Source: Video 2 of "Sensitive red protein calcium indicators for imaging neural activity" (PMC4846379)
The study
The authors engineer red fluorescent protein calcium indicators by mutagenesis and screening in cultured neurons, then test them in mice, flies, zebrafish and worms.

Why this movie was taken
To try imaging a red and a green indicator together in intermingled neuronal processes. It is in vivo two-photon imaging of layer 1 of mouse primary visual cortex (V1), about 50 µm below the pia, with one 1000 nm excitation source. Red: jRGECO1a in apical dendrites of layer 5 neurons (Cre-dependent virus, KJ18-cre mouse). Green: GCaMP6s in axons coming from cortical area LM. Both get brighter when calcium rises. Left: image, 40 x 40 µm, scale bar 10 µm, clock in seconds. Right: ΔF/F0 traces from four regions, one red and three green; scale 1 s, 30% (red), 100% (green). Acquired at 15 Hz, 5-frame moving average. A white arrowhead probably marks the direction of a moving grating shown to the mouse, as in Video 1; this caption does not say. In the paper's standard protocol, 4 s blanks alternate with 4 s gratings, eight directions. The first frame shows only scale bars.

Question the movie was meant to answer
What calcium signals, if any, appear in the red dendrites and green axons, and how do they compare in timing?

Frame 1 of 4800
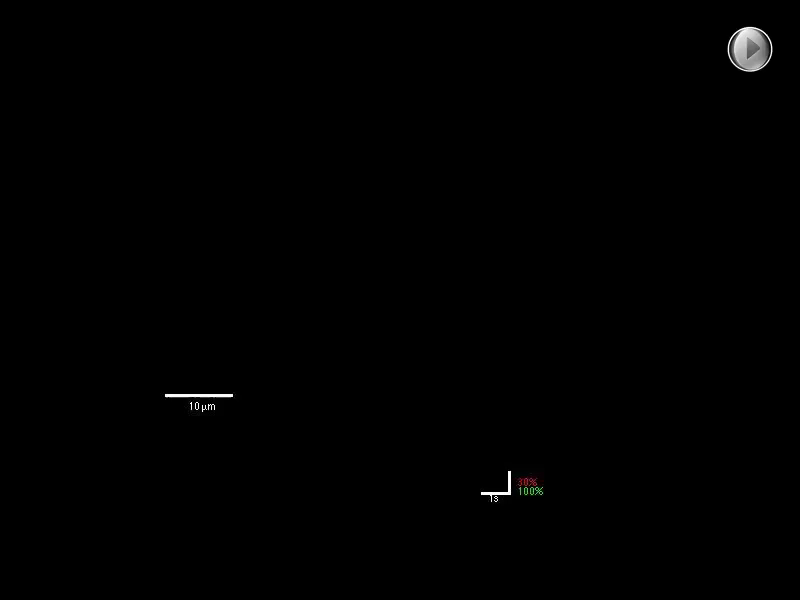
Layer 1 of mouse V1 is a meeting place for two sets of processes. Layer 5 pyramidal neurons send their apical dendrites up to just beneath the pia, and the higher visual area LM sends axons back into V1, where they run among those dendrites. Action potentials travelling along an LM axon open voltage-gated calcium channels, chiefly at boutons, where calcium triggers transmitter release. In the dendrites, calcium can enter through synaptic NMDA receptors, with back-propagating spikes, or during regenerative dendritic spikes, so a dendritic rise need not mean that the soma fired.

Here jRGECO1a reports calcium in the dendrites and GCaMP6s reports it in the axons, both through calmodulin-based sensors that brighten on binding calcium. The movie asks when each population is active, probably during moving gratings. Timing needs care: GCaMP6s decays slowly, jRGECO1a faster, and the five-frame average blurs events over about a third of a second. Even coincident signals would not prove that these axons synapse on these dendrites.

The state of the neurons is still unknown. This opening frame contains only the scale bars, with no tissue image or traces, so its darkness is not evidence of silence or low calcium. Baseline must come from later frames.

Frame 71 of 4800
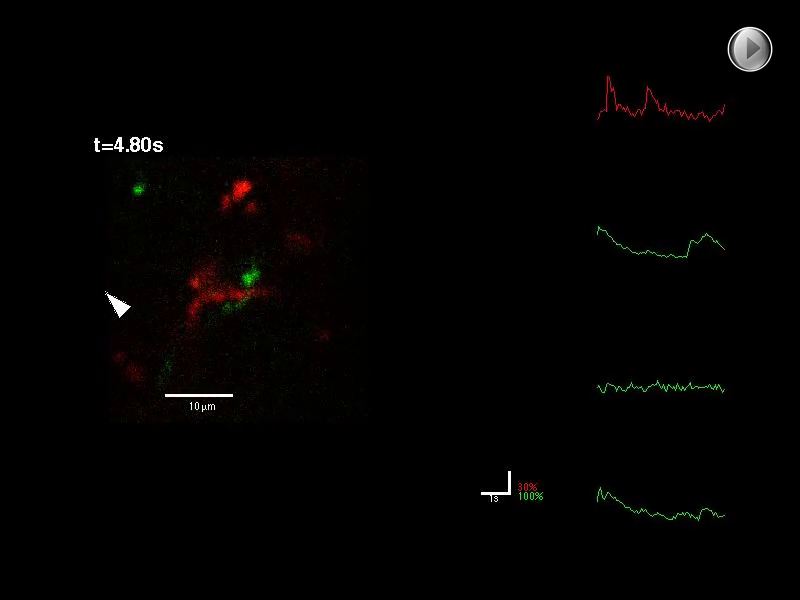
The imaged dendrite and axons are active before any grating cue appears, and at different times. The dendritic jRGECO1a signal jumps near 0.4 s and again near 1.9 s, by roughly 50% and 35%, each time falling most of the way back within about half a second. These may be back-propagating spikes or local dendritic events; one region cannot separate them.

GCaMP6s in the first and third axonal regions is meanwhile declining, probably clearing calcium from activity before the recording began. The first then rises abruptly near 3.4 s, steps up again to about 100% by 4.1 s, and decays. The bouton beside the dendrite and patches below it brighten together by 3.73 s, suggesting spikes invading one axon. The third region shows a smaller rise of about 60% near 4 s, and the second stays flat.

The arrowhead is absent at 3.73 s but present at 4.27 s, so the first axon's rise began before it, probably spontaneously. No clear dendritic transient accompanies that rise; any grating response cannot yet be judged.

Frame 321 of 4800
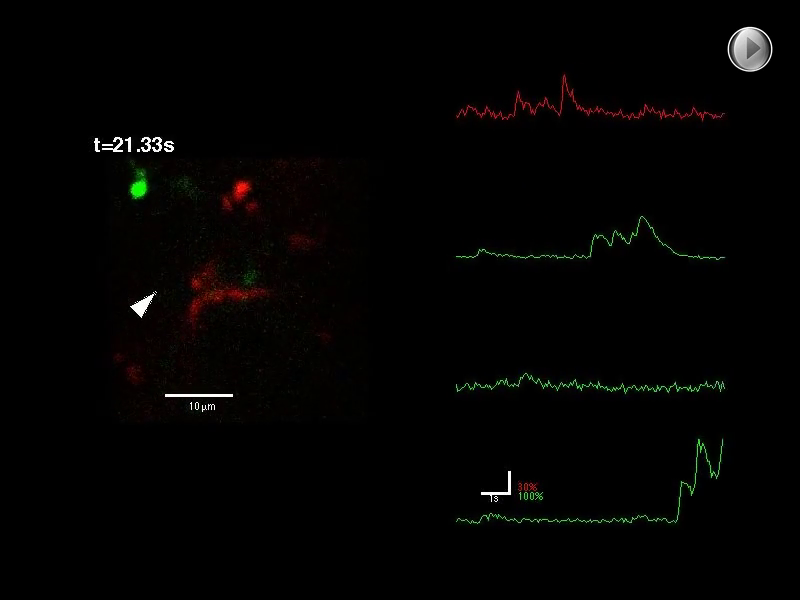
The LM axons and the dendrite are active mostly in separate episodes, so calcium entry is specific to each process. The dendrite's jRGECO1a signal and the first axon's GCaMP6s signal do rise together near 8.6 s, just after the first cue, but dendritic transients near 13.6 and 15.3 s (about 30% and 50%), during the second cue, have no such partner in that axon. The second axonal region shows only a modest bump near 13.9 s.

The first axon then climbs in steps from about 16.3 s to roughly 175% near 18.2 s, probably as spike bursts add calcium faster than it clears. The bouton, patches below the dendrite and a longer segment brighten together again, strengthening the single-axon reading. The arrowhead, present at 16.00 s, is gone by 16.53 s, so this may be an offset response or spontaneous.

As that axon returns to baseline, the third region starts rising near 19.6 s and reaches about 350%, matching the bright distant bouton. The upward-right cue appears only between 19.73 and 20.27 s, so the rise began just before the new grating and one trial cannot establish tuning.

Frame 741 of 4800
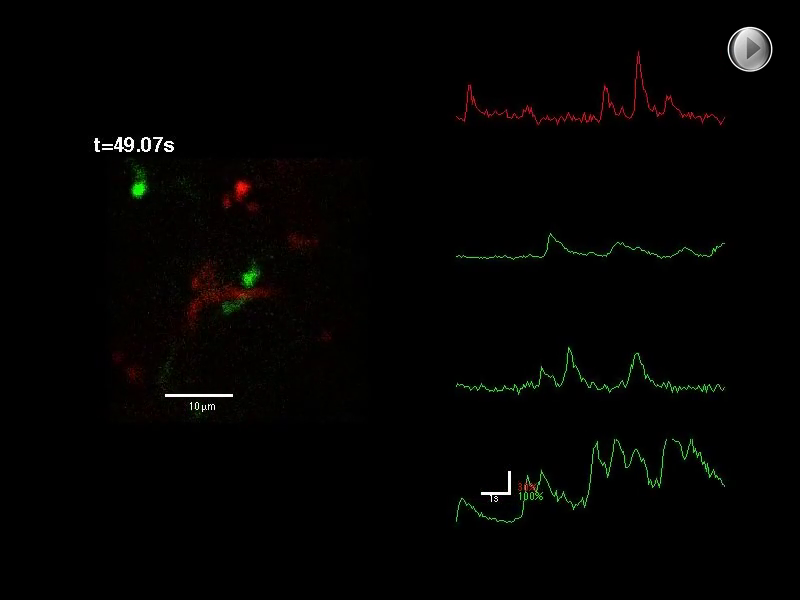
The dendrite and LM axons now show more overlap, which qualifies my earlier "mostly separate episodes". Two dendritic transients near 22.1 and 22.7 s, during a grating cue, accompany a rise in the second axonal region while the third is still off the plot. Near 46 s the dendrite's largest transient so far, about 85%, coincides with another second-region rise of roughly 145%, and this axon lights up where it crosses the dendrite near its branch point. The pairing is unreliable, because that axon also peaks near 43.3 s without a clear dendritic partner. Shared visual or arousal-related drive is as plausible as a synapse.

The third region is the most active. It surges about 260% near 27.6 s, in the blank, beside a single dendritic transient, then builds from about 41.5 s, repeatedly reaching the top of the plot between 44 and 48 s and falling by 49 s. Much of this plateau spans the downward cue, but it began earlier, so a grating response is only possible. Repeated spikes probably outpace calcium clearance and GCaMP6s decay.

Near 35 s, without a cue, the first axon's bouton, patch and longer segment brighten together again, supporting the single-axon reading. The third region rises about 80% with it, so distinct axons may share input.

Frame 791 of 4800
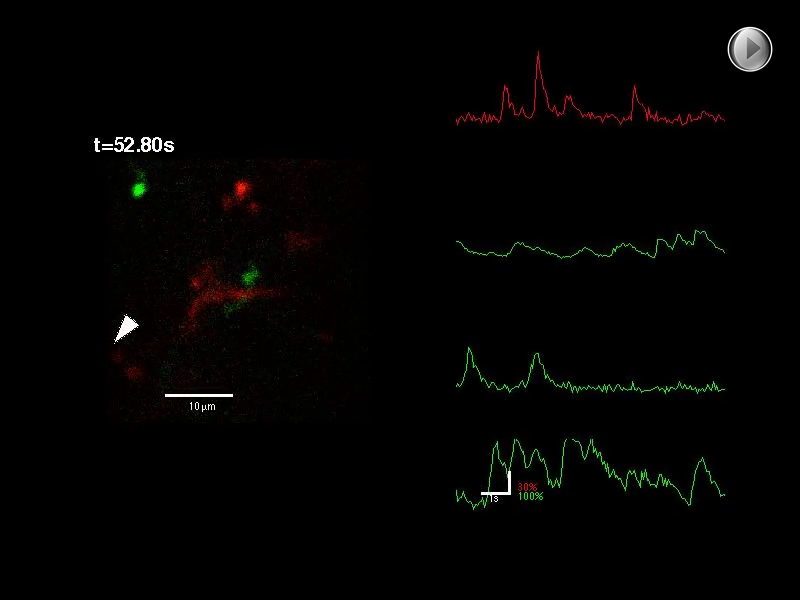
The LM axons are firing in the blank period before the new grating, so these events are probably spontaneous or arousal-related. After a small bump near 49.3 s, the first axon climbs in three abrupt steps near 50.5, 51.2 and 51.8 s to roughly 115%, as expected if successive spike bursts add calcium before GCaMP6s recovers. Its bouton, the patch below the dendrite and the longer segment brighten and fade together again.

The third region sinks unevenly from its plateau until about 51.6 s, then gains roughly 200% within half a second. That rise overlaps the first axon's last step, so some input may be shared. Both rises precede the arrowhead, which is absent at 51.73 s and present at 52.27 s; both signals then fall under it.

The dendrite fires a single transient of about 45% near 49.6 s, overlapping only the first axon's small bump, and stays quiet through the larger steps. The second region is flat throughout. LM axon activity therefore does not reliably predict calcium entry in this dendrite.

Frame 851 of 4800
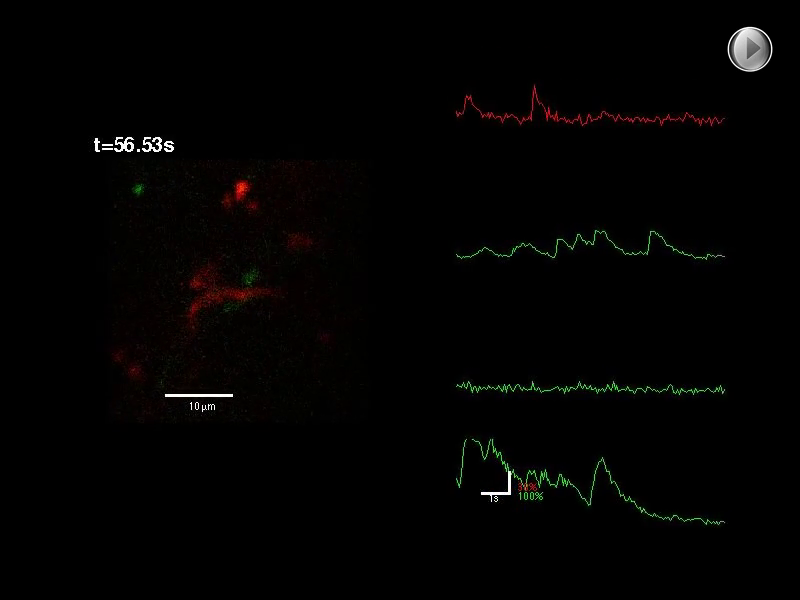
The LM axons diverge during this grating cue: one fires while another falls quiet. The first axon's GCaMP6s signal jumps to roughly 115% near 53.8 s, almost two seconds after the cue appeared, and returns to near baseline by about 55.5 s. This looks like one brief spike burst followed by calcium clearance and slow indicator decay. Its bouton, the patch below the dendrite and the longer segment brighten together again, as expected of one axon. Similar steps preceded the cue, so this event need not be visually driven.

The third region falls smoothly from its 52 s peak, by about 250%, levelling out after 55 s as its bouton dims. Spiking there has probably stopped or become sparse, whether suppressed by the grating or simply finished.

The dendrite shows no clear transient and the second region stays flat through the cue's end, between 56.00 and 56.53 s. Activity in the neighbouring first axon was therefore again not enough to produce detectable dendritic calcium entry.

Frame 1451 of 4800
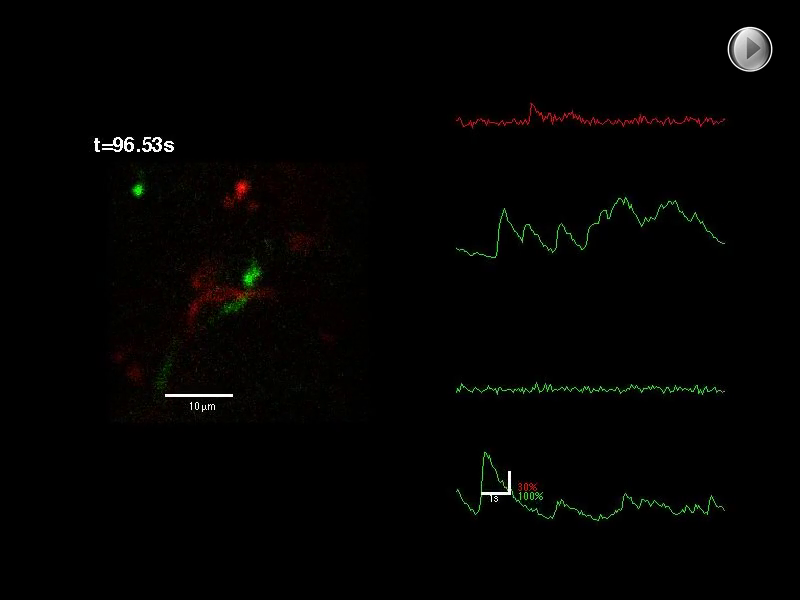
The first LM axon starts all its main episodes between grating cues, which leaves room for an offset response as well as the spontaneous firing I favoured earlier. Its GCaMP6s signal rises near 58.0, 65.5 and 73.9 s, the last two by over 200%, each about 1.5-2 s after a cue ended. It stays near baseline after the upward cue, so the pattern is not dependable. At 88.0 s, as the next cue ends, it begins a series of overlapping rises, reaching about 255% near 92.7 s and lasting through the rightward cue, probably repeated bursts outpacing calcium clearance. The bouton, the patch below the dendrite and the longer segment are brightest together, again like one axon.

The third region rises during one cue (68-72 s) but also before another (82-84 s), then peaks near 87.6 s, just ahead of the first axon, so shared drive is possible.

Dendritic transients of roughly 25-30% overlap axonal activity near 58.9 and 89.3 s, but are absent at the first axon's 65.9 and 74.3 s peaks. Two more, near 76.5 and 78.8 s (about 40% and 30%), fall in the upward cue, and others near 60.3 and 84.2 s closely follow cue onsets. The second region stays flat.

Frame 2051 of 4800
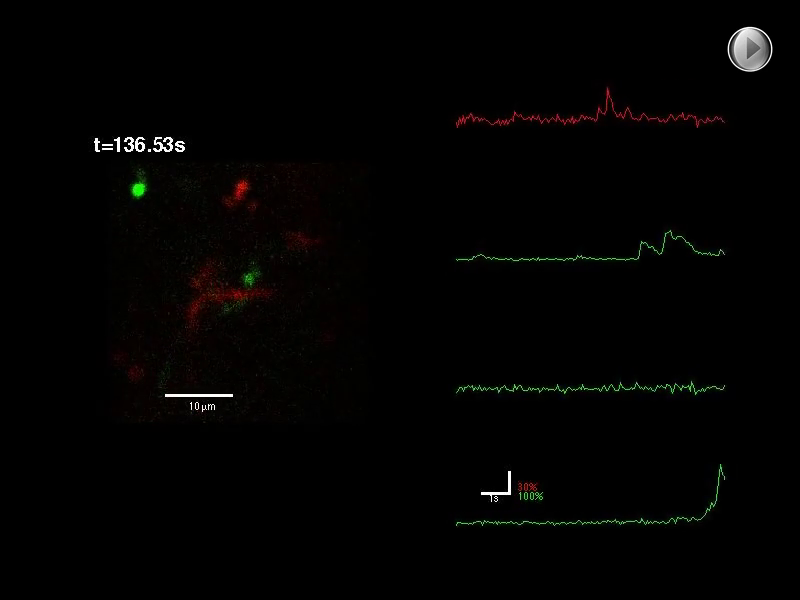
The LM axons switch between joint and private activity, with a long quiet spell between. The third region surges alone by about 220% near 97 s, in the blank. Near 112 s, about when the downward cue ends, all three axonal regions rise together (roughly 160%, 85% and 290%), and the dendrite's jRGECO1a signal jumps about 30% near 113 s. An offset response or a change in arousal could recruit them all; the delay alone does not show that these axons drive the dendrite.

Elsewhere they separate. The dendrite fires near 102 s and 132 s with flat axonal traces, the latter just after cue onset. The first axon peaks near 119 s and again at 133-135 s, both within cues, which shows that its rises are not confined to the blanks. From about 125 to 131 s, all four regions are nearly silent although the leftward cue comes and goes, so gratings do not drive them reliably.

The third region then ramps up and surges to about 230% near 136.4 s, brightening its distant bouton around cue offset.

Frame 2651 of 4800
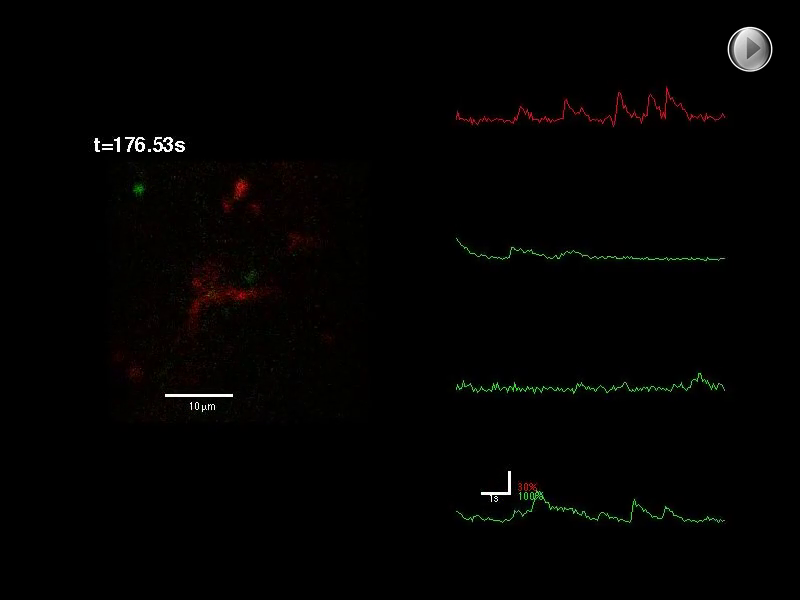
The layer 5 dendrite fires in trains, and these are the first sign of a repeatable grating preference. Its jRGECO1a signal shows about seven transients from 139 to 146 s, four of them during an upward cue. It stays nearly flat through the diagonal and rightward cues, then fires at least five more (about 20-40%) from 169 to 174.5 s. The directions repeat every 64 s, so earlier transients at 13.6-15.3, 76.5 and 78.8 s also fell in upward cues, and those near 46 and 172.6-174.4 s in downward ones. The cell may therefore prefer one orientation, although both trains began before the cue.

The LM axons join the first train. The second region rises about 190% near 141 s, where this axon crosses the dendrite's branch point, followed by the first near 141.5 s. All four regions are then active in the blank at 145.7-146.5 s, and the third goes on alone to the top of the plot near 147.5 s as the dendrite falls silent. Shared drive could explain the joint start, but not the divergence.

The axons also fire without the dendrite: the first near 153 and 156 s, brightening its bouton, patch and segment together, and the third by about 260% near 158 s. Small third-region rises near 173 and 174 s accompany dendritic transients while the first axon is flat.

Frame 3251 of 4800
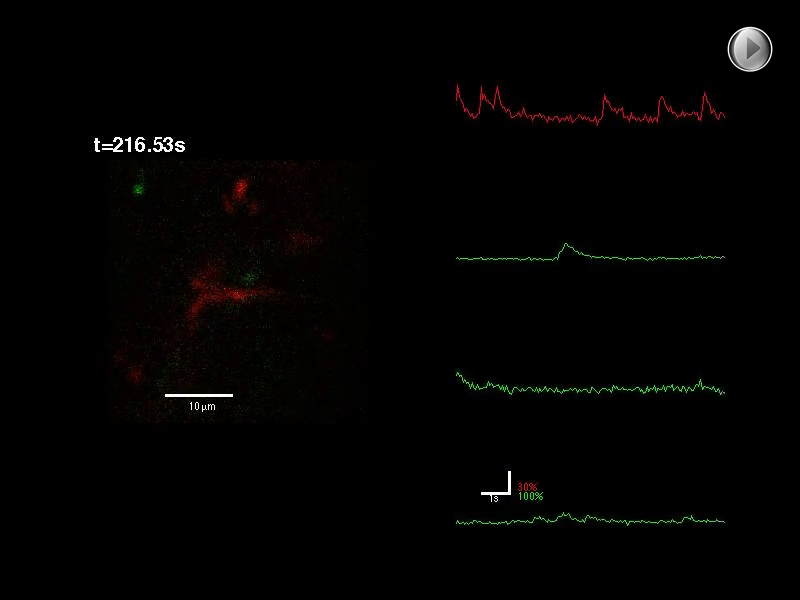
The dendrite's preference for upward gratings gains support, although its calcium entry is not confined to that direction. Five jRGECO1a transients (about 30-45%) fall between 205 and 208 s, almost exactly the upward cue, without the early start of the previous train. The dendrite also fires about three times during the leftward cue (188.8-190.8 s), twice in the blank near 194 s, and three times from 212 to 216 s, the up-right cue. It was silent in the same two directions one cycle earlier, so either its tuning is broad or its responsiveness varies with brain state.

The axons keep their own schedules. The first rises from about 182 s, late in the down-left cue, and stays active to 190 s; its bouton, patch and longer segment brighten together again. Near 190-192 s all four regions are active, suggesting shared drive. The second axonal region then surges twice by nearly 300% (197.5 and 198.4 s) during the up-left cue, accompanied by the third but not the dendrite, although this axon crosses the dendrite at its branch point. During the dendrite's upward train, only the second region rises appreciably.

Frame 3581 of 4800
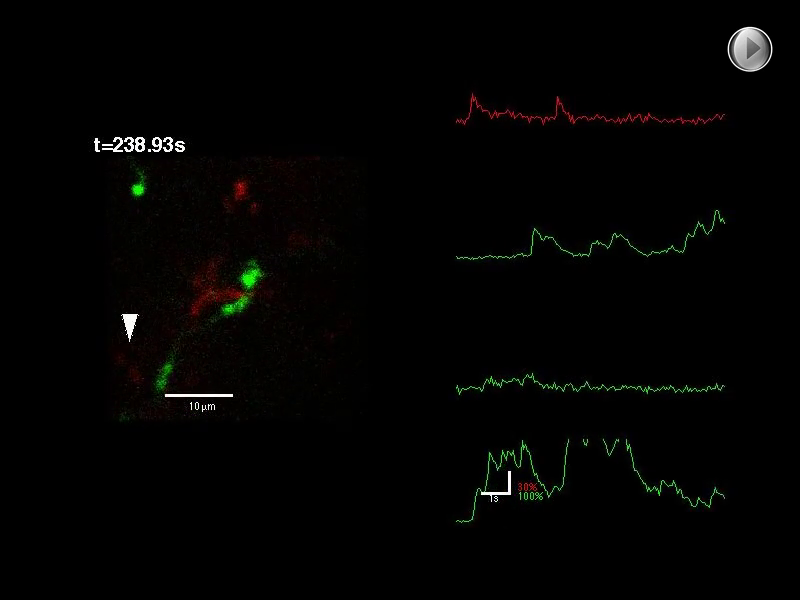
The layer 5 dendrite and the third LM axon are active together twice after a quiet spell, possibly through shared drive. The dendrite is silent through the rightward cue, then gives jRGECO1a transients of about 30% near 229.5 and 232.7 s. Each falls, within the averaging, at the start of a third-region surge: the first reaches about 330%, the second stays at the top of the plot until about 235.3 s. One begins about 1.5 s into the down-right cue and the other in the blank, so grating drive alone does not explain them. The axon's plateaus probably reflect sustained spiking; the dendrite gives only brief onset responses. Two coincidences could also be chance.

The dendrite stays quiet in the downward cue so far, which weakens my suggestion that it prefers both directions of one orientation. There the first axon climbs to about 200% from 237.5 s. A thin lit strand now links its patch to the longer segment, the best evidence yet for one axon, as calcium rises between its swellings too. Meanwhile the third axon's signal falls unevenly.

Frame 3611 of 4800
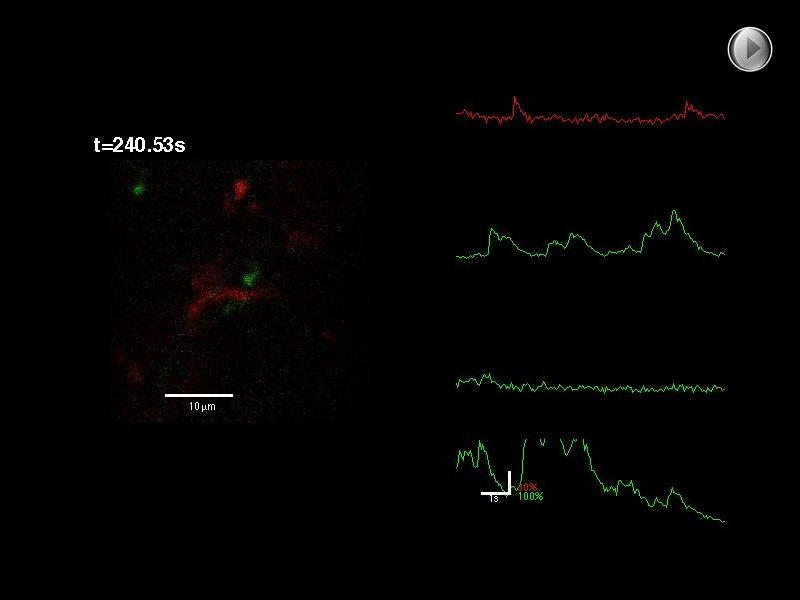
The layer 5 dendrite now fires late in the downward cue, just as the LM axons fall quiet. Its jRGECO1a signal jumps about 25% near 239.1 s, roughly 3 s after expected cue onset, and the branch brightens along its length past the crossing bouton, as a back-propagating spike or dendritic spike would produce. That corrects my earlier reading that it was silent in this cue, but one small event restores little of the case for downward tuning.

The first and third axonal regions made a joint step near 238.6 s, about half a second before the dendrite, so shared drive remains likely; the delay does not prove a synapse. Both then decline through the cue's end, between 240.00 and 240.53 s. The first axon's bouton, patch, linking strand and segment fade together in about a second, probably because spiking stopped and calcium was cleared. The third region settles near its level before the 230 s surge. The second stays flat.

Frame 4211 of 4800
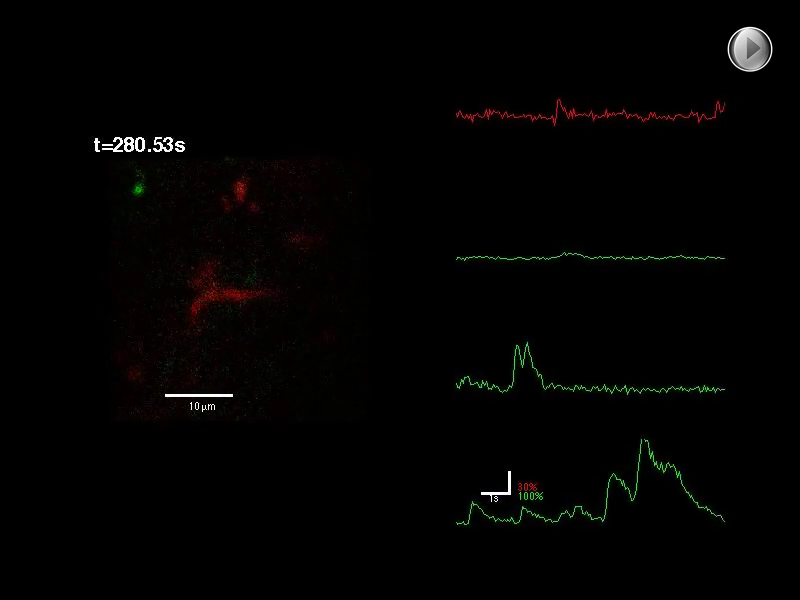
The layer 5 dendrite is quiet during the upward grating (268-272 s), so my upward-preference reading is weakened: its jRGECO1a transients near 265.2, 267.1 and 267.9 s precede that cue. It also fires three times in the blank from 249 to 251 s and once just after the leftward cue begins, and misses nearly all of the up-right cue. Behavioural state or internal drive may govern it as much as direction does.

The second axonal region also has a claim to upward drive. It rises to nearly 300% near 269 s, as it did, more modestly, in three of the four earlier upward cues, but fires again near 273 s in the blank. Its swelling over the dendrite's branch point and a patch at the field's edge are lit during that second event.

The first axon surges near 259.4 and 261.7 s, its bouton, patch and segment bright together, with the third axon joining near 259.9 s. The third then surges to the top of the plot twice: at 264.2-265.2 s, in the blank just after the up-left cue, and near 277.5 s, within the up-right cue. The dendrite shows no transient during the first axon's two surges or the third's second one, and only a small one as the 264 s surge begins to fall, so axonal firing alone does not explain its calcium.

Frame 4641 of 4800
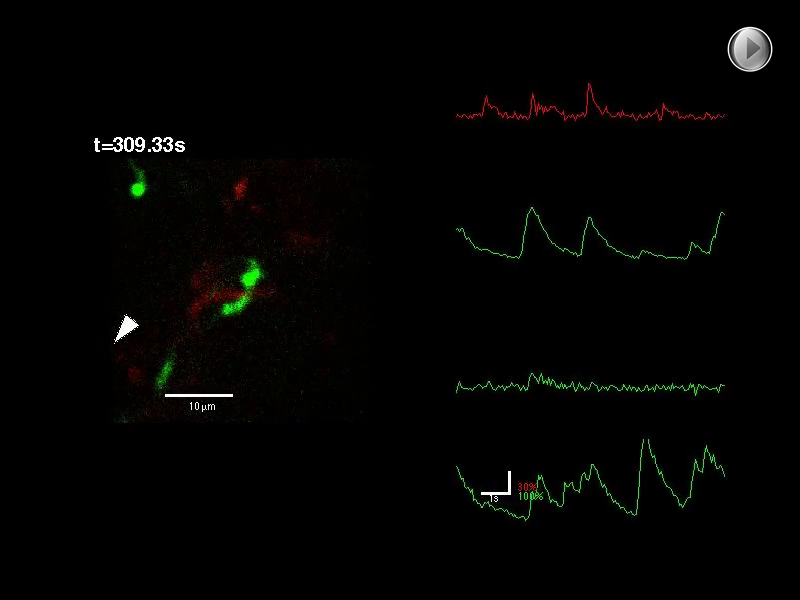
The layer 5 dendrite and LM axons pass from separate firing to nearly synchronous activity, possibly through shared visual or arousal-related drive. From about 286.8 to 290.5 s the dendrite gives three jRGECO1a transients while all axonal regions stay near baseline. The first and third axons become strongly active from about 297.5 and 298.5 s, in the blank, so the grating did not start this phase.

Near 302.1 s, in the downward cue, all four regions rise together, and near 304.3 s, just after it, the dendrite (about 45%), the first axon and the third peak together. The link remains loose: the dendrite fires near 300.4 s as both axons decline, and shows at most a slight bump after the third reaches the top of the plot near 306.5 s. Coincidence within the averaging window cannot give causal order.

The first axon climbs to about 190% soon after the down-left cue starts, its bouton, patch and segment bright together. Its rises near 54, 119, 182 and 244 s also fell in that direction, a tentative preference despite its frequent firing elsewhere.

